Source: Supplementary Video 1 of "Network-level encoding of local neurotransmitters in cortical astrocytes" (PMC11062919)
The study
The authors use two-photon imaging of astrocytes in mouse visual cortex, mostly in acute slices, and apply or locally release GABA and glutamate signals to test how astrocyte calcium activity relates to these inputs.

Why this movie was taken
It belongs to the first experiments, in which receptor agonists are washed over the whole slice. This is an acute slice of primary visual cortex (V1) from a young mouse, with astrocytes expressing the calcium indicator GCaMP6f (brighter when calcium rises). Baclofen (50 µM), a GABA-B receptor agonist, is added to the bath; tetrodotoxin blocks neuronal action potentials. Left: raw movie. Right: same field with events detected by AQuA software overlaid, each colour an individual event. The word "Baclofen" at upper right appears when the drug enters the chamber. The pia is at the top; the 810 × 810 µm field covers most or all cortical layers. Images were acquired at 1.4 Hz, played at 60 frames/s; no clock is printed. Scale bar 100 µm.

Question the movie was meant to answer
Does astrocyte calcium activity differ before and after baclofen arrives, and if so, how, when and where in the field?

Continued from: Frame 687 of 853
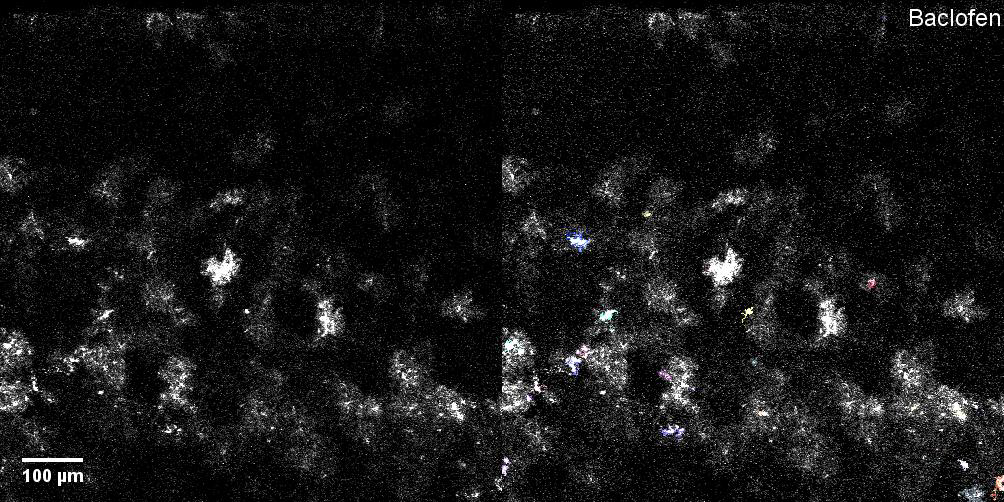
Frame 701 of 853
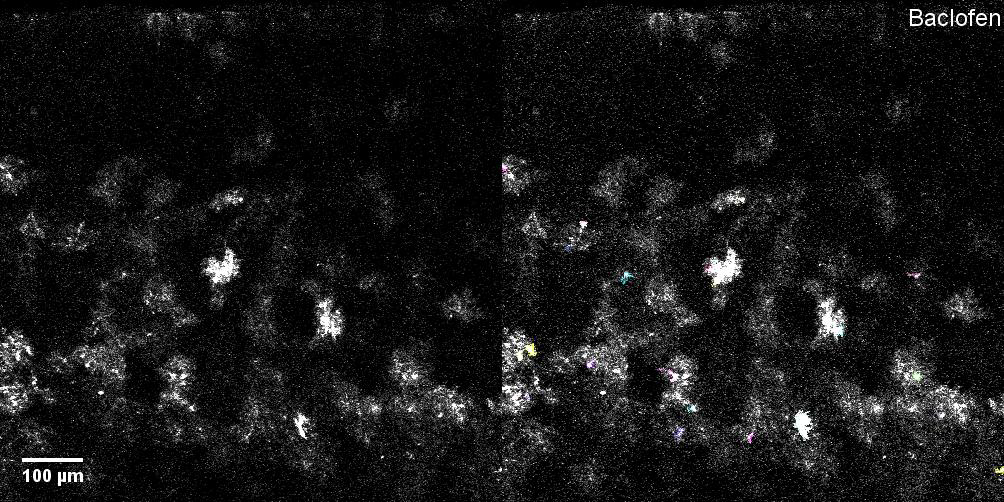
The astrocytes sustain the baclofen response at about 501 s, 169 s after the drug was marked, with some 15-20 sites active and a deep-layer release now the strongest. A tiny focus appeared about 670 µm below the pia at 492 s, brightened within about 3 s, and by 497 s spanned roughly 30 × 40 µm, holding near that size since. This fits a local release recruiting neighbouring stores through IP3 receptors, and no nearby territory joined in. It lies at the same place as the deep domain that fired near 413, 421 and 435 s, so one deep astrocyte fires again after about a minute of mostly low activity, now more strongly than before.

The upper mid-depth cell active earlier shrank to a spot by 497 s, then a new focus lit about 30 µm toward the pia. The two foci that had risen almost together had both ended by 494 s, which leaves a shared signal possible but unproven. An astrocyte branch beside the dark gap fired for under 5 s, showing how briefly a single process can activate.

A thin process within about 30 µm of the pia was marked for several seconds but was faint in the raw signal, so superficial responses remain sparse.

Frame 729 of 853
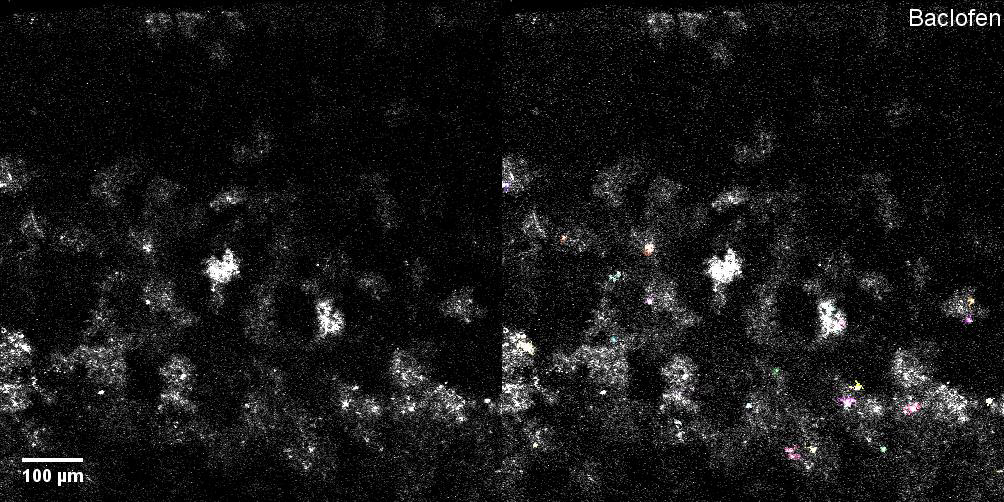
The astrocytes sustain the baclofen response at about 521 s, 189 s after the drug was marked, but it has again broken up into roughly 20 small foci. The strong deep-layer release kept its full extent until about 502 s, then shrank to a core by 505 s and was gone by about 507 s. A rise that takes a few seconds, holds for about 6 s and collapses in 4-5 s suggests that release stops abruptly across the domain and pumps then clear the calcium.

The astrocyte beside the dark gap then fired along its pia-facing margin, peaking near 507 s and waning over about 10 s, while a tiny focus just deeper stayed marked to 521 s. The earlier strong responder lit a short process pointing away from the pia for several seconds without a clear rise in its already bright body. A new mid-depth focus appeared by 514 s, nearly tripled by 517 s and is now fading. These mixed durations fit continuing receptor drive, with each domain's stores and clearance probably setting its timing. In upper cortex, only a focus about 165 µm deep was marked, for under 3 s, in the territory that had fired before.

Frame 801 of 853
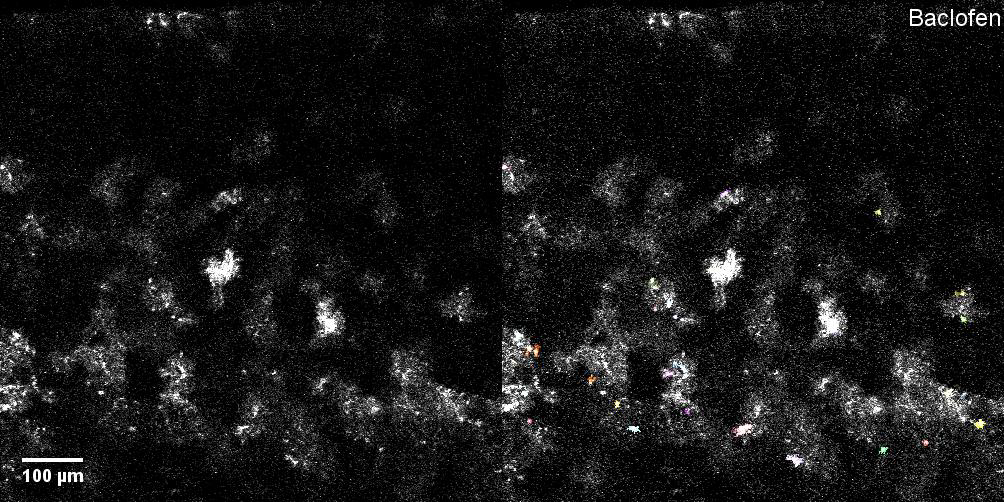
The astrocytes still sustain the baclofen response at about 572 s, 4 min after the drug was marked, with some 20 small, mostly mid-to-deep sites active and no sign of fading. The clearest change is at the pia: a surface structure, probably an astrocyte or endfeet of the glia limitans, rose to about three times its resting signal by 529 s, with a short extension into the cortex. It dimmed by 546 s but stayed above rest, then brightened and was marked again at 555-560 s. This is the strongest superficial signal so far, and nothing like it occurred there before the drug. The neighbouring surface patches stayed in place and changed little, so tissue movement does not explain it.

A domain about 740 µm deep stayed raised throughout, with peaks near 538, 557 and 572 s and AQuA marks breaking between them. A process near it grew from a spot into an elongated event within 9 s and ended, and tissue close by later lit again. Such repeats fit continuing receptor drive with release restarting before calcium is fully cleared. The brightest cell fired along its deeper process, whereas one margin beside the dark gap was marked at every sampled moment from 555 s. Distant sites still didn't synchronise.

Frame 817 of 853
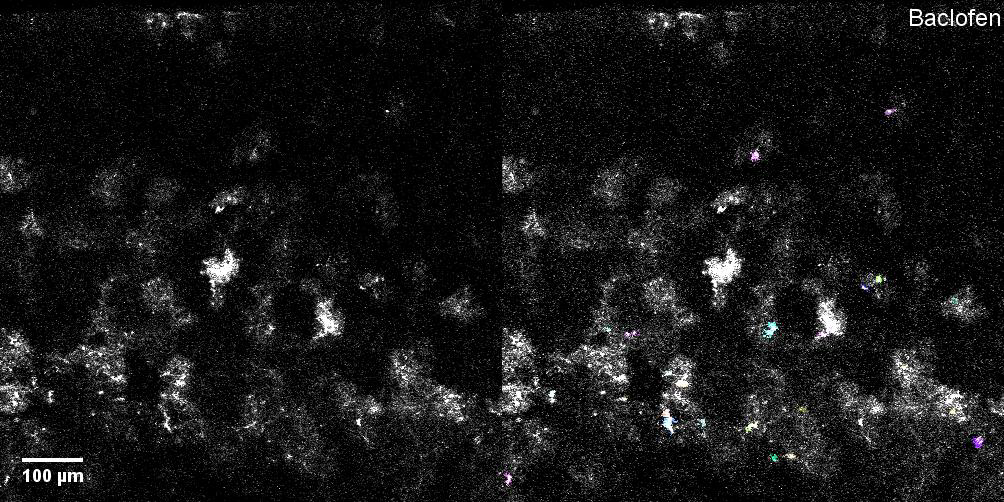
The astrocytes keep responding at about 584 s, some 250 s after baclofen was marked, with 15-20 small sites active and turning over within seconds. The territory beside the dark gap stayed active in its pia-facing part until about 578 s. A process roughly 80-90 µm deeper then lit by 580 s and was brighter at 584 s. Release may have shifted within one arbor, although a neighbouring cell could own that process.

A mid-depth astrocyte gained a 25 µm patch within 4 s, about 20 µm from a brief earlier spot, while the brightest cell's deeper process stopped firing by 580 s. The recurrent deep process ended by 578 s and re-lit within 6 s, which again fits quick local recovery under continuing drive.

The surface structure brightened a third time near 577-581 s, along a slightly different stretch of the pia, and then dimmed. Three separate rises with neighbouring tissue in place make this a recurrent calcium response at the surface. Two new foci, about 160 and 230 µm below the pia, show that upper responses persist but remain sparse.

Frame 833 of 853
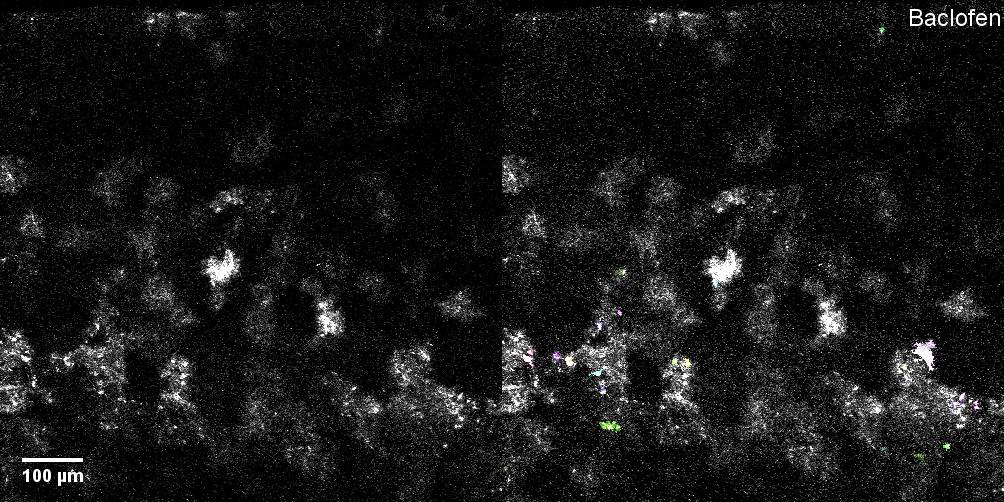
The astrocytes keep responding some 260 s after baclofen was marked, at about 595 s, with 15-20 sites active and most lasting only seconds. The deep process beside the dark gap dimmed by 589 s and was off by 591-593 s, then two foci lit in the pia-facing part by 594 s. Activity therefore alternates between these regions, which argues against a one-way shift within an arbor.

Another deep process stayed marked from about 585 to 589 s and ended by 591 s, whereas a patch about 670 µm below the pia widened to some 30 µm and has lasted roughly 9 s. Such different durations under the same drug suggest that local stores and clearance set timing. The strongest new rise is at the pia-facing margin of a deep astrocyte, where a 30 µm domain climbed to about four times its resting signal within 4 s.

In upper cortex, a focus about 160-180 µm deep recurred within 15 µm of the previous site. AQuA has now marked this territory nine times since about 421 s and not once before the drug, so at least one upper-layer astrocyte site responds repeatedly to baclofen, though weakly.

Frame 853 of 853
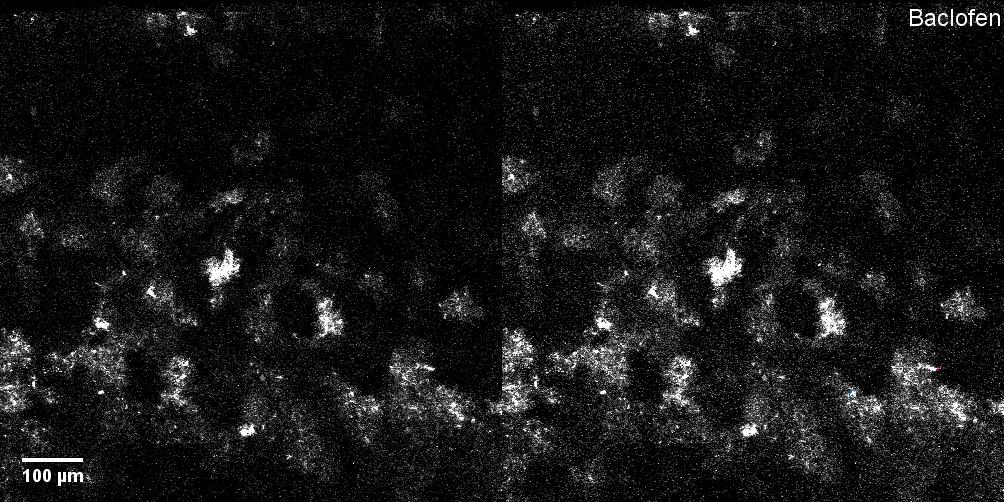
The astrocytes are still responding when the recording ends at about 609 s, some 277 s after baclofen was marked. AQuA marks fall from about 20 to almost none in the last 4 s, yet the number of sites brightened in the raw signal is as high as before. The loss of marks is therefore a detection limit for rises cut off by the recording's end, not recovery.

In deep cortex, a small focus about 680 µm below the pia persisted for several seconds, then climbed and widened to roughly 25 µm from about 606 s, consistent with local release recruiting nearby stores. Two separate mid-depth sites and one near the pia rose within the same few seconds. No front links them, so chance overlap under shared drive is as plausible as a common signal. The near-pia site also fired near 105 s, before the drug, so its activity need not reflect baclofen.

Overall, baclofen was followed by a lasting increase in asynchronous, mostly mid-to-deep activity over a sparse baseline, with fewer upper responses. With spikes blocked, this supports astrocytic GABA-B signalling but doesn't prove that the action is direct.

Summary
Cortical astrocytes sense GABA partly through GABA-B receptors. In prefrontal astrocytes these raise calcium through phospholipase C and IP3-sensitive stores (PMC12257579), none of which is visible here. For about 332 s before baclofen was marked, the astrocytes were spontaneously active but sparse: about three sites at a time (none to nine), mostly 10-20 µm across and lasting seconds, some of them recurrent. The response built up after a delay. Activity still looked like baseline about 15 s after the marker, climbed from about 370 s, and by 386 s some 14 sites were active and one mid-depth astrocyte had brightened across most of its visible territory. From about 400 s to near the end, about 20 sites (12-31) were active at any moment. Small foci alternated with wider rises, such as a deep release near 498 s, and individual sites rose, faded and fired again. No wave crossed the field. Raw activity was undiminished at 609 s; AQuA marks dropped only because rises were cut off by the recording's end.

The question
Yes: astrocyte calcium activity differs before and after baclofen. New events start between five and six times as often and the largest spread further, but a typical event lasts as long as before (about 4 s), so the drug mainly recruits more local releases. The increase lasts to the end without clear fading. Frames 1-433 show the sparse baseline; frames 541, 627, 701 and 801 show the increase. Onsets are asynchronous and mostly mid-to-deep: event starts rose about sixfold below 250 µm but about twofold above it, from few events. In the companion recording of the same field, the mGluR agonist t-ACPD raised calcium severalfold in upper-layer astrocytes too, so their weak baclofen response is not simply a failure of the indicator, although small events in dim cells may still be missed. These are counts from one slice, without vehicle, antagonist or washout, so neither a direct astrocytic action nor generality is established.

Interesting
First, some sites fire repeatedly while baclofen remains. One deep domain fired near 413, 421, 435 and 499 s, and one upper territory, unmarked before the drug, was marked nine times from 421 s. Fixed release domains may cycle through store or IP3-receptor recovery, but some baseline sites also recurred, so baclofen may raise the rate of an existing process. I am confident in the recurrence, less in the mechanism. Faster imaging and IP3R2-deficient astrocytes would test it.

Second, astrocytes sharing one bath drug respond independently, with only occasional near-coincident rises, whereas t-ACPD lit much of the same field at once and its marked events then subsided. The cells can therefore respond together; GABA-B drive may simply be too weak, leaving local receptor density, store content or drug access to set timing. I am confident there is no field-wide wave, but unsure whether the coincidences exceed chance. Shuffled event times, a baclofen dose series and gap-junction block would help.

Third, a structure at the pia rose to about three times rest near 529 s and again near 559 and 579 s, with neighbouring tissue in place. Glia limitans endfeet may respond to GABA-B drive. I am confident in the calcium rise, but not in the cell's identity or its dependence on baclofen, since other superficial sites fired before the drug. Endfoot labelling and a GABA-B antagonist would test this.

